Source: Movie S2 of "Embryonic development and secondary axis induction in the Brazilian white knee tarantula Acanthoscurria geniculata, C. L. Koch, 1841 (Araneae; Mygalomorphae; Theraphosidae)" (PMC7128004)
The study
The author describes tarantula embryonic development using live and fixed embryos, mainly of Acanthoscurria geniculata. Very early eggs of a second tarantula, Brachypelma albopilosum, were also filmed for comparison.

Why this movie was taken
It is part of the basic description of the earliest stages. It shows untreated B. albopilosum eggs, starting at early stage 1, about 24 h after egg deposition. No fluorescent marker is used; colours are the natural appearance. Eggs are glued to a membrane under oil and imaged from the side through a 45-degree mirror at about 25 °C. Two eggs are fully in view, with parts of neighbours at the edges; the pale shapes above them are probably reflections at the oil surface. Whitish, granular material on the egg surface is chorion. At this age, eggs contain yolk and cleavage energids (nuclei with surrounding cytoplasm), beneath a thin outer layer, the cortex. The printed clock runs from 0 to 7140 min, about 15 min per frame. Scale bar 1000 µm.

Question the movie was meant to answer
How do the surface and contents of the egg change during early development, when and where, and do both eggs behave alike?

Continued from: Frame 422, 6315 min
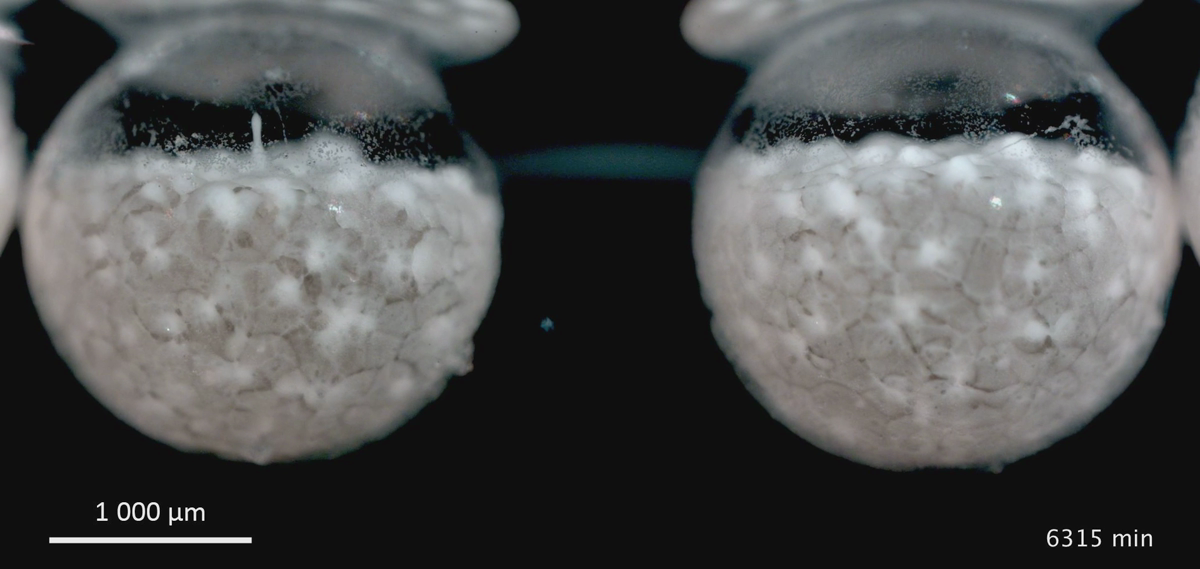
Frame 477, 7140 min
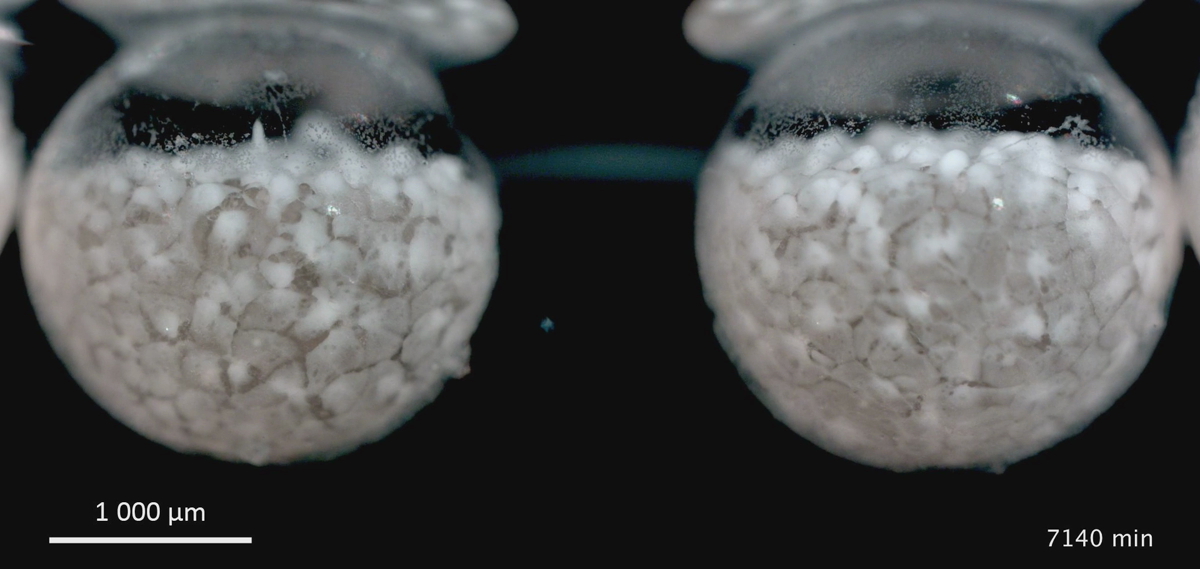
Both eggs now probably divide their energids once more and partition the surface around the daughters, an early step toward a blastoderm. In the left egg, a star near the upper gap elongates by about 6375 min and becomes two by 6435-6525 min: one rounds into a smooth dome and the other stays at the margin. A patch near the underside doubles at the same time. Dark seams cut between neighbours from about 6870 min, dividing a broad star below the equator into separate lobes. In the right egg, the brightest mound at the upper margin splits in two at about 6700-6825 min, as does a star below the equator, so it trails by some 300 min. This is about 1000 min or more after the previous division. Its bright cobbles, roughly 100 µm wide, multiply mainly after this, while its central star keeps broad rays.

Cytoplasm gathering around each daughter and contracting along furrows would explain the domes and seams, though closed membranes remain unproven. The dark hollows widen.

Both upper surfaces keep bulging, narrowing the fluid gap further. The left egg's strand shortens from about 220 to 125 µm as its base rises; its outer end also recedes slightly near the end, as if its anchor were loosening. Neither egg shows a complete cell layer or germ disc by the movie's end.

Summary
Each egg is a yolk mass under a thin cortex. The cortex divides into polygonal fields long before any energid is recognisable below it: the right egg has upper fields at the start, and the left forms them from about 300 min. Two bursts of internal movement reshape the fields, near 560 and 1690 min in the left egg and 700 and 1950 min in the right, probably contractions tied to hidden energid division. Pale patches of cytoplasm meanwhile shift around the yolk. From about 3400 min diffuse clouds, probably energids, rise beneath the fields and become rayed stars. They appear to divide at about 4200-4350, 5250-5430 and 6375-6525 min in the left egg, and at about 4350-4600, 5300-5520 and 6700-6825 min in the right. As the first of these divisions occurs, the left egg's upper contents begin to leave the vitelline membrane (from about 4200 min), followed by the right egg's a few hours later. The envelope stays in place, so fluid probably fills the gap, expelled by contraction. Withdrawal ends by about 5900 min, and the surface then bulges back into the gap by some 50-100 µm. By 7140 min, about six days after laying, compact domes are separated by seams, probably an early step toward a blastoderm that is not yet complete.

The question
The movie answers this partly. It shows the surface changes and their timing clearly: cortical fields over most of each egg by 2700 min, stars and gaps confined to the upper egg at 4830 min, joined gaps at 5520 min, and domes or cobbles with dark seams at 7140 min. Both eggs follow the same sequence. The right egg usually trails by about 100-300 min, although its first upper fields formed earlier; its cobbles are denser on the upper margin, while the left egg's domes spread further down. The contents are answered less well: opaque yolk hides deep energids, no marker identifies nuclei or membranes, and the far side is unseen. Energid arrival, division and cell formation therefore remain inferences, though repeated doubling in both eggs makes division likely.

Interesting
The visible doublings come about 1000-1150 min apart, and the two early bursts of movement are separated by a similar interval. One slow division cycle may drive both. I am moderately sure of the rhythm and less sure of the link. Fixing eggs during and between bursts, and counting stained nuclei, would test it.

The gap opens uppermost in both eggs. Gravity acting on heavy yolk, or a fixed egg axis, could place it there. I am confident of the position but not the cause. Turning eggs before 4200 min, or mounting them in different orientations, would separate these.

The left egg stays tethered by a strand drawn out of one cortical field beside an opening in the cortex. It reaches about 300 µm, then shortens steadily from about 5400 min, mainly as its base rises. The cortex may adhere to the vitelline membrane at discrete points. Cutting the strand and watching for recoil would test for tension; electron microscopy could show the contact.

Fields form before energids arrive and do not split with the stars, yet later seams run between bright domes. Surface partitioning may start without local nuclei, with membranes closing later. Nuclear and membrane stains on eggs fixed at about 3000, 4800, 5500 and 7100 min, or dye injected into one field, would show when compartments close.

